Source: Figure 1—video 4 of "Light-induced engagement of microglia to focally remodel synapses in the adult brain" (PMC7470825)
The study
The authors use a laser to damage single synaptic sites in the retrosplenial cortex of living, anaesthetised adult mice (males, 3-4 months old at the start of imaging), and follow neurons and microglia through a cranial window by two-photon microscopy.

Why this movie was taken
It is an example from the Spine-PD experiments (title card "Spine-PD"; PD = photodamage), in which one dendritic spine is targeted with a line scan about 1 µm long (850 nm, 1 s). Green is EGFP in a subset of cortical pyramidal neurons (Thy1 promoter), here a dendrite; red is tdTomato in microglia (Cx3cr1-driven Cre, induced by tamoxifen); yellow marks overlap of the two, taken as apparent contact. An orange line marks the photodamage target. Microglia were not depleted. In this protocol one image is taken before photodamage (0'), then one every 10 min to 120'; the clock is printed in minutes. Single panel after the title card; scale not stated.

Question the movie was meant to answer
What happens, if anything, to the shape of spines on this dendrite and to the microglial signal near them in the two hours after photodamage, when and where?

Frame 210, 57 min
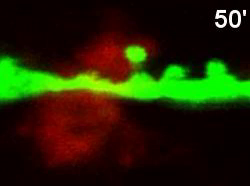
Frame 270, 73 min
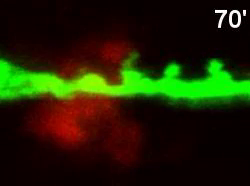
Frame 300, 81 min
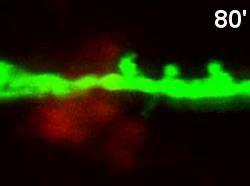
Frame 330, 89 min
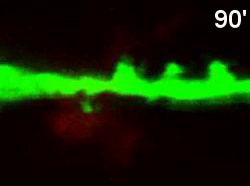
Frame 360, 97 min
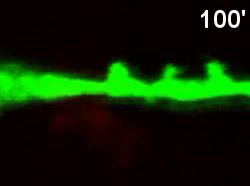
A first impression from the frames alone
Late second instability: the shaft pinches to a thread at 60', bulges at 70', and shows two swellings with a waist at 80'. Seen: the shaft was thin at 40' and thicker at 50', then a short stretch dims to a near-gap at 60', with tdTomato on both sides meeting across it. A rounded bulge stands beside that place at 70', and two low swellings with a waist follow at 80'. The shaft is even by 100'. Known: injured dendrites can bead reversibly when ion balance and cytoskeleton fail. Inference: this is a delayed, very local beading episode an hour after a 1-s lesion, or squeezing by processes crossing the dendrite. Overlying tdTomato would not by itself remove EGFP signal, but a dip of the shaft out of the focal plane could.

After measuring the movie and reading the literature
Injured dendrite stays unstable, pinching and bulging briefly
After one spine was hit by a laser, about 1 µm of the dendrite beside it thinned, looked almost interrupted at 60 min, bulged at 70 min and looked even again by 100 min; the one other spine-targeted dendrite filmed with microglia present also showed changing narrow spots, some with little microglial signal.

A laser aimed at one spine can also injure the shaft that carries it. Here the neighbouring shaft behaves abnormally for over an hour and then looks even again. What cannot be tested comes first: there is no z-stack, no ion or cytoskeleton reporter, one image before damage, and one depleted Spine-PD movie. Cause and mechanism are therefore inference.

The pinch is in the pixels. The movie is 13 stills, each repeated. At 60' green along the shaft drops to 169 of 255 over about 1.4 µm, with display-saturated shaft on both sides; half-level diameter falls to 7 px against a segment median of 14 px. It is a dim bridge, not a break. At 70' a rounded lobe stands on the same site, not beside it. At 80' two necks flank a lobe, and by 100' the outline is smooth. The undamaged shaft keeps its width and sharpness, so focus was not lost generally.

The timing needs correcting. The segment was already thin at 20-40', with its lowest transverse signal at 30' (8.7, against 10.2 at 60'). Only 50' looks recovered. One unstable period from 10-20' to 80' fits as well as two episodes.

Dips below a fixed level occur in 3 of 12 post-damage images here, 9 of 12 in the other Spine-PD movie with microglia, and 0 of 12 in the depleted one. The Near-Spine-PD movie with microglia shows none. Against specificity, one neck in the second movie lies about 2.6 µm from the target, and a thin undamaged dendrite reads low on the same measure. One depleted dendrite cannot show that microglia are needed.

Did microglia squeeze the dendrite? At 60' red peaks within 1-2 px of the pinch, but both centre on the lesion. At 50' and 70' there is no such relation, and in the second movie necks at 50-90' occur with little red. Squeezing remains possible at 60' only.

The main optical rival is a local axial bend. An injured shaft moves sideways by over a micron in the second movie, and the passages read do not say whether movies are projections. The short dip and the lobes make this less likely.

The passages I read do not describe shaft calibre; Figure 1-supplement 2A prints the 70' bulge but labels only the filopodium. Beading beside laser lesions in living cortex is published (PMC6060065). What remains is a small time course of one known kind of injury response.

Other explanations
1. Axial bending or small z-shift of a mechanically displaced segment: 20%. For: in fig1-video1 the mid-path shifts from y=88 to 106, about 1.5 µm, so similar axial moves are plausible. Contact area was measured on maximum projections, but the Methods passages read do not say how movies were made. Against: very short dip, sharp neighbouring shaft and spines, lobes as well as necks. Untested without the stack.

2. Squeezing by microglial processes as main cause at 60': 15%. For: red peaks at the pinch; green and red anticorrelate along the shaft at 20' (-0.73), 60' (-0.62), 80' (-0.69), 90' (-0.79); no necks in the one depleted Spine-PD movie. Against: both centre on the lesion; correlation is 0.03 at 0', 0.11 at 50', 0.17 at 70'; in fig1-video1 necks at 50-90' have red of only 9-36, and its reddest times (10-20', up to 251) are not the most pinched; fig1-video2 has red over the shaft without necks.

3. The 70' lobe is a spine or filopodium seen end-on: 5% for the whole sequence, more plausible for the lobe alone. Stubs appear near the site at 60' and 90'.

4. Colour-display or compression artefact: 3%. The pinch is present in green alone.

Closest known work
Nearest: PMC6060065 (opened at keyword passages): laser injury in living cortex makes nearby dendrites form beads. Same: local beading beside a laser lesion. Differs: 60 s lesion; the passages read give no time course of pinching and recovery beside one ablated spine. That time course is all that is left as new.

PMC4916329 (opened at keyword passages): microglia wrap and pinch off swollen axons in slices. Differs: axons, hyperactivity; dendrites were not wrapped.

PMC13564900 (opened at keyword passages): dendritic shaft constrictions about 0.5 µm wide, stable on repeated imaging, uninjured.

PMC12502544 (abstract only): excitotoxic dendritic beading, widespread and long-lasting. PMC4703956 (abstract only): deliberate laser cutting of dendrites.

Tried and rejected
Global defocus or drift: rejected, undamaged shaft stable after registration. Merge or compression artefact: rejected, pinch present in green alone. Red overlap as a necessary cause: not supported, late necks in fig1-video1 have little red. First fixed-column width gave false zeros at 30' and 80'; replaced by a path-following width. Volume conservation of lobes: not measurable, green clipped. Fig1-video5 as a comparison: rejected, dendrite below the threshold before damage. 'Lobe beside the pinch': rejected, it is on the pinch site.

